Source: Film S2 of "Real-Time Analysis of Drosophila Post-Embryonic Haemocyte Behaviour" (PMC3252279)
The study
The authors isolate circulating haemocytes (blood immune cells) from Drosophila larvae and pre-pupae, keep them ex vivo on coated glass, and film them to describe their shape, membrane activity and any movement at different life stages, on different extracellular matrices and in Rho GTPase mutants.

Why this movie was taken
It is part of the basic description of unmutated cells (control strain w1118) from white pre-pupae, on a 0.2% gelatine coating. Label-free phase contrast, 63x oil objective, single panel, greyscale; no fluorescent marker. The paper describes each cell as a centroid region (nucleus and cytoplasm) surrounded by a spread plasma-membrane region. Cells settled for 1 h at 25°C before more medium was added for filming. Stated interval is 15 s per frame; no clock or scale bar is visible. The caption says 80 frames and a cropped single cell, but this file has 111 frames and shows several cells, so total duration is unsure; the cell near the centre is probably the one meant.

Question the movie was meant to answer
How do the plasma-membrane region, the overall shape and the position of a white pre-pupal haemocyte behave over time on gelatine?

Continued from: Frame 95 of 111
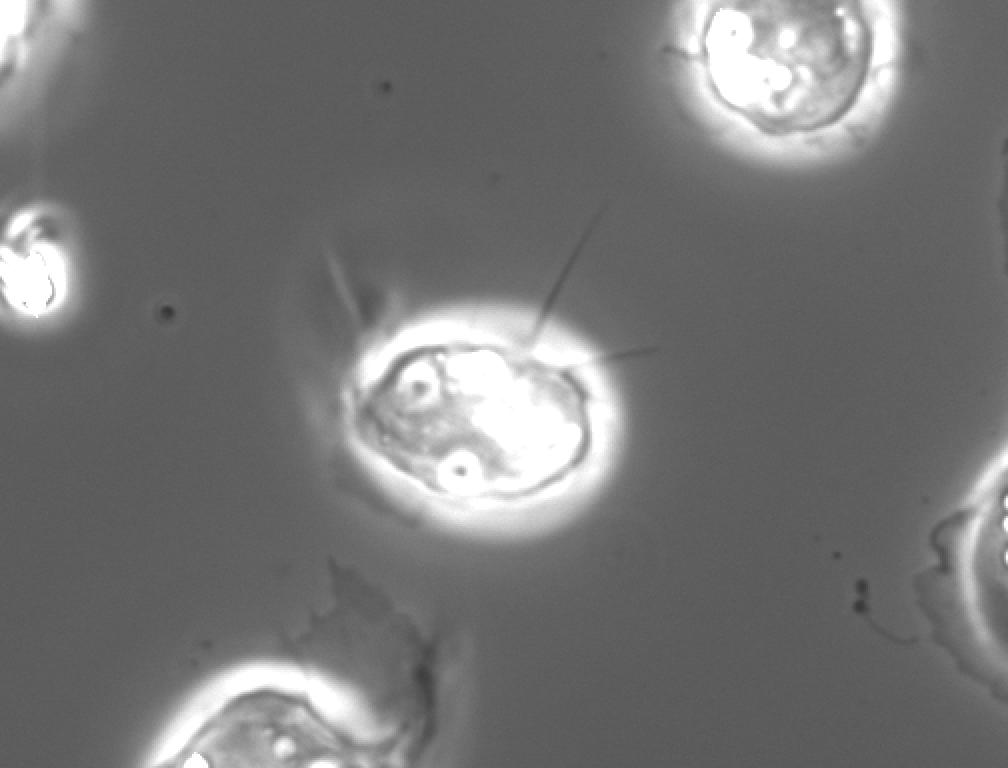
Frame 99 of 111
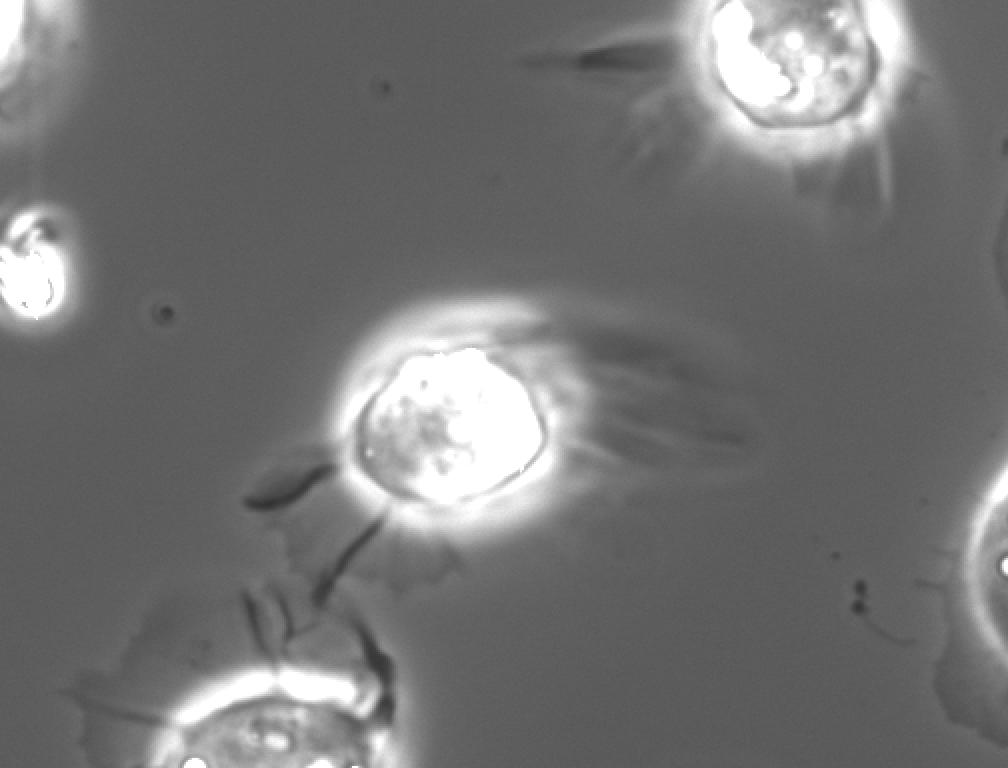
The central haemocyte re-spreads toward the lower haemocyte after its collapse, while its opposite side raises membrane that is probably free of the gelatine. A faint sheet and one rib first creep out of the lower flank. Then sheets and ribs change abruptly in several cells within one step, so a recording gap is possible and this speed can't be trusted. The far side of the body draws in while the near side barely moves, so the cell rounds rather than travels. Its brighter, merged inclusions fit thickening.

Over the last 30 s, the adherent fan condenses into one stout blade as a toothed sheet widens beside it, again pairing folding with protrusion. The opposite streaked veil sways and stays blurred while the lower ribs are sharp, suggesting unattached ruffles.

After the abrupt step, one rib tip meets or overlaps the tip of the lower haemocyte's fold. Within about 15–30 s the two part, and that cell's facing sheet buckles into dark ribs and starts to draw back beside the meeting point. This resembles a local contact response. In embryos, colliding haemocytes retract their sheets together and move apart, but not when one partner is static (PMC4398973). Here neither body retreats, so repulsion is unproven. The upper neighbour also puts out processes.

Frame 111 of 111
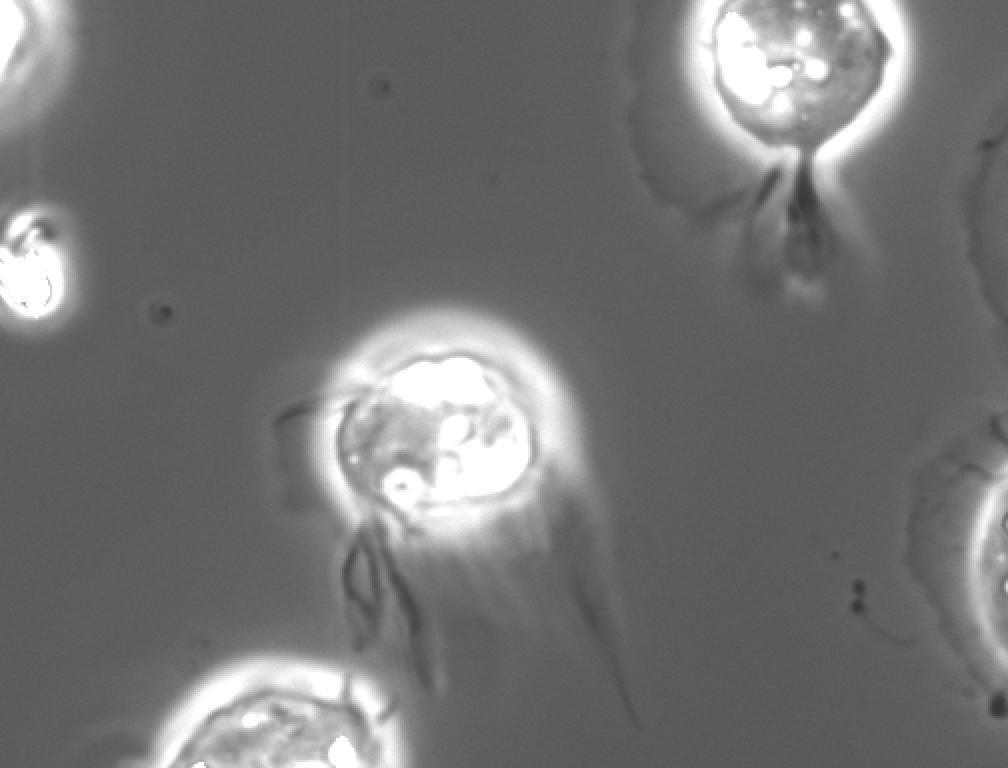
The central haemocyte sweeps its membrane around the body while travelling very little. Over about 180 s the blurred veil swings from the far flank to the underside, supporting the idea that it is poorly attached. The opposite, sharper fan buckles into a zigzag, sends one long rib to the lower haemocyte's folded edge, then loses it within about 30–45 s. The remaining ribs swing under the body and fold into a loop, probably as adhesions fail and tension bundles slack membrane. The body shifts slightly toward its side flank, mostly in the last minute, as a small sheet opens there. Inclusions become separately resolved, so the body may be flattening again, though focus could contribute.

The lower haemocyte loses its broad sheet. Its folding began before this long rib arrived, but just after the earlier rib met its fold, so contact could have helped trigger it. Its body does not retreat, and by the end it raises small spikes toward the hanging loop, so lasting repulsion is not shown. The upper neighbour gathers a fan into a stalk while spreading a sheet beside it. Remodelling persists to the end, with net travel limited by repeated reversals.

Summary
The haemocyte carries a thick body on a thin, adherent membrane sheet. Actin assembly probably pushes the sheet out, while adhesion and actomyosin tension decide whether the body follows or the sheet folds back. Times assume 15 s per frame; abrupt steps into frames 52, 63, 74 and 97 may be recording gaps, so later times are less certain.

From 0 to 4.5 min the central cell spread a fan, crawled toward it by about four-tenths of a body length, and lost most of it. By 6.5 min (frame 27) it had compacted and was spreading membrane on the flank facing its upper neighbour. That membrane collapsed by 9.5 min. The cell then crawled behind a broad sheet until about 14 min, trailing a fine thread (frame 52). It reversed around 15.5–16.5 min, stretching its old front into a blade (frame 74), then turned toward the upper flank by 21 min. Its sheets collapsed by 23.5 min. After a rib met the lower haemocyte's fold (frame 97), that cell's facing sheet folded back, but neither body retreated. To the end, at 27.5 min, the cell swept loose membrane around a smaller, thicker-looking body. Neighbours remodelled too, unsynchronised.

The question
The membrane region never settles: it spreads, ribs, folds and retracts locally within 15–60 s, often with opposite behaviour on different sides. The overall shape cycles between angular, oval, teardrop and rounded (frames 1, 27, 52, 111). The body moves in three similar runs, each a little under half its original length and about 4 min long (frames 1–19, 39–57 and 63–79). Changes of direction leave it only about two-thirds of a body length from its start (compare frames 1 and 111). This fits other work on pre-pupal haemocytes ex vivo, which wander within a confined area, stopping and re-polarising at each turn (PMC3863427).

The movie answers clearly for membrane and shape, and partly for position. One cell, no scale bar, uncertain duration, possible recording gaps and focus changes prevent reliable speeds. It cannot show whether gelatine or life stage causes this behaviour.

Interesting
1. Many "spikes" may be folded sheets. Sheets condensed into rods, and one rod reopened as a fan (frames 57–67). Adhesion failure and lateral tension could bundle membrane, making it a reserve for re-spreading. I am fairly confident about the interconversion, less so about the mechanism. Test: image membrane and actin markers together with interference reflection, and deplete fascin to see whether rods persist.

2. The cell builds its new front before it turns. Protrusion grew at the rear before the body reversed (frames 57–67), perhaps through competing Rac-driven edges. No cue is proven, but its lower-flank sheet had come close to the lower haemocyte just before (frames 60–62), so a contact effect is possible. Moderate confidence in the order, low in the cause. Test: use a Rac activity sensor with edge tracking in isolated cells, and locally photoactivate Rac.

3. Late on, the cell appears to lose adhesion while staying active: sheets lift and curl, then blurred veils swing around a thicker body (frames 85–111). This could be a normal adhesion cycle or light stress. Low confidence, because focus contributes. Test: follow talin-GFP and interference reflection, compare reduced light exposure, and film longer for recovery.

